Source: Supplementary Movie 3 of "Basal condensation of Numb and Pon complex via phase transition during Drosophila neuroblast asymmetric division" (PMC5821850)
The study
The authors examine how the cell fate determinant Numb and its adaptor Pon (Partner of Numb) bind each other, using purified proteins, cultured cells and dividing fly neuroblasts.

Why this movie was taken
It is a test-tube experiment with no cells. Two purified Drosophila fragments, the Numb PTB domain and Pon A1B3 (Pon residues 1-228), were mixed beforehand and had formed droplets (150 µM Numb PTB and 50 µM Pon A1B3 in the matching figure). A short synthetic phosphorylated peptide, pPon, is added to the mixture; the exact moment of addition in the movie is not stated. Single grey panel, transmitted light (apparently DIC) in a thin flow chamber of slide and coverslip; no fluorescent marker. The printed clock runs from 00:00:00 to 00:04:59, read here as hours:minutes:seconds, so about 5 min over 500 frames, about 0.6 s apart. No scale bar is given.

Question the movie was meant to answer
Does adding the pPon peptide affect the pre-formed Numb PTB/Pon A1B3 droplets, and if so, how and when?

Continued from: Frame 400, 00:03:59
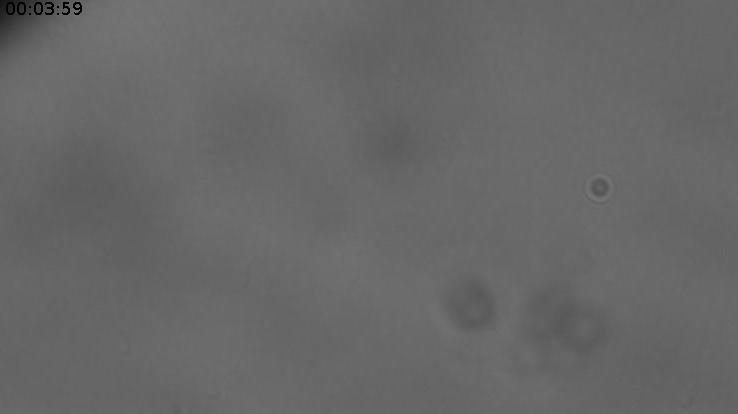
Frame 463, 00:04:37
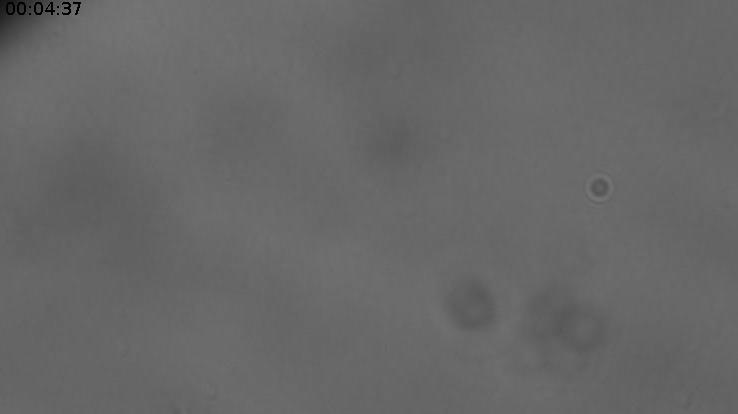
The Numb PTB/Pon A1B3 mixture stays dispersed, and the last trace of the largest condensate blends into the uneven background, falling to the level of the frame-to-frame flicker by about 255 s. The system has essentially reached its endpoint. No droplet re-forms during these 38 seconds, as expected if pPon still occupies enough PTB sites to keep the network from reconnecting, although dilution by the added liquid would also fit.

Dispersed does not have to mean fully unbound. Small PTB–Pon complexes, or a thin protein layer on the glass, would be invisible in transmitted light. What the movie shows is loss of the condensed phase, not the breaking of every link.

The whole course is strongly front-loaded: small droplets begin to fade near 14 s and most are gone by 25 s, the largest is almost alone by 46 s and loses its internal structure by about 106 s, leaving a faint residue that takes more than two further minutes to disappear.

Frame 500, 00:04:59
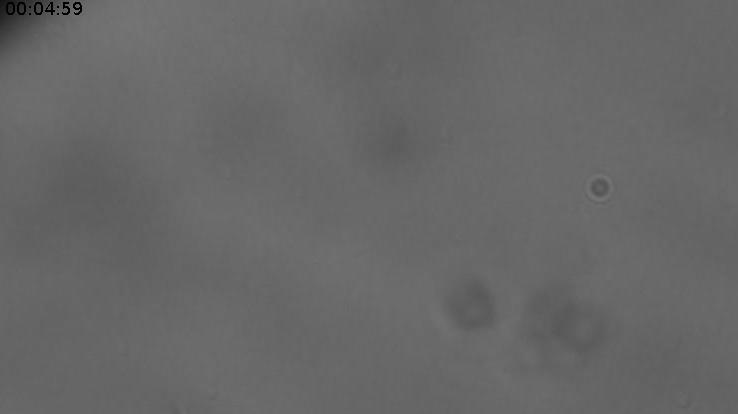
The Numb PTB/Pon A1B3 mixture shows no visible change in these last 22 seconds: no droplet re-forms, and nothing stands out where the largest condensate lay beyond the uneven background. A faint ringed mark near the lower right edge has been there since before most droplets dissolved, so it is not new condensate. Freed protein may still be in the chamber or may have been carried off by the flow seen earlier; either way, the lack of regrowth suggests that conditions no longer favour the condensed phase.

The movie therefore shows pre-formed droplets lost after the peptide was added, without visible recovery by its end. The likely cause is pPon competing with Pon's motifs for the PTB surface, as reported for this phosphorylated peptide [PMC8508713], which would mean the droplets depend on reversible, multivalent PTB–Pon links. In this movie alone that remains an inference, because dilution is not excluded without a buffer or non-binding peptide control. The first visible loss, near 14 s, is not the moment of addition; pPon itself is invisible and may have arrived earlier.

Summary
Numb PTB and Pon A1B3 condense into dense droplets because PTB domains bind repeated motifs near Pon's N terminus and link the proteins into a network [PMC8508713]. From 0 to about 13 s the droplets stay intact; the sample is pushed and defocused between about 7 and 12 s, and apparent fading at 8 s reverses with refocusing. At about 14 s the smallest droplets lose most of their contrast, and half a second later the largest droplet's interior breaks into fine, winding domains. Most small droplets are gone by 25 s, and mid-sized ones are reduced to traces or gone by 46 s. In the largest, the domains first sharpen, then from about 25 s coarsen into a foam of protein-poor pockets, which fail mostly from the edges inward between about 61 and 88 s; the last disappears by 106 s. A smooth residue then loses about half its contrast every 35 to 40 s and merges with background by about 255 s; no droplets re-form by 299 s. The likely cause is pPon capping PTB sites, removing the bridges that hold the condensate together.

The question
Yes: the pre-formed droplets dissolve, small ones first, and the largest after breaking up internally. The 0 and 10 s frames give an intact baseline, 15 and 25 s show internal breakup and loss of small droplets, 126 s shows only a faint residue, and 299 s shows no recovery. In the study's peptide-free movie of the same two proteins, droplets last ten minutes, spreading and merging without any foam, so spontaneous loss is unlikely. The movie answers the question only partly, because it does not establish the cause. Competition by pPon for the PTB surface is the best explanation and is reported for this peptide [PMC8508713], but neither binding nor peptide arrival is visible. Particles drifting past from about 34 s show that solution flows through the chamber, and no buffer or non-binding peptide control excludes dilution. The push at 7 to 12 s may be the addition itself, but that is a guess; first loss at 14 s is not a measured addition time.

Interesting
1. Only the largest droplet develops a lasting foam. Peptide may enter faster than protein leaves, so thick droplets demix internally while small ones simply shrink. Enzyme-digested DNA droplets behave similarly, all shrinking while only certain larger ones form vacuoles [PMC10275875]. I am fairly confident of the pattern, but here it rests on one large droplet. Confocal imaging of labelled pPon and PTB across many droplet sizes would test it.

2. Before breakup, the peanut-shaped body keeps its neck and the largest droplet keeps its corner. This need not mean a gel: in the study's peptide-free movies similar shapes last for minutes while droplets slowly fuse and spread on glass, and a bleached Numb PTB droplet recovers about half its lost signal in roughly 30 s. A viscous liquid wetting the glass fits best. Fusion assays on passivated glass would separate viscosity from pinning.

3. The residue outlasts the foam by more than two minutes and fades by a steady fraction, although solution flows past it. More tightly linked or glass-adsorbed protein might remain, though slow diffusion beside the glass could also explain it; my confidence is low. Labelled Numb and Pon, different surface coatings, peptide doses and phosphorylated versus unphosphorylated peptide would help, with a buffer control for dilution.

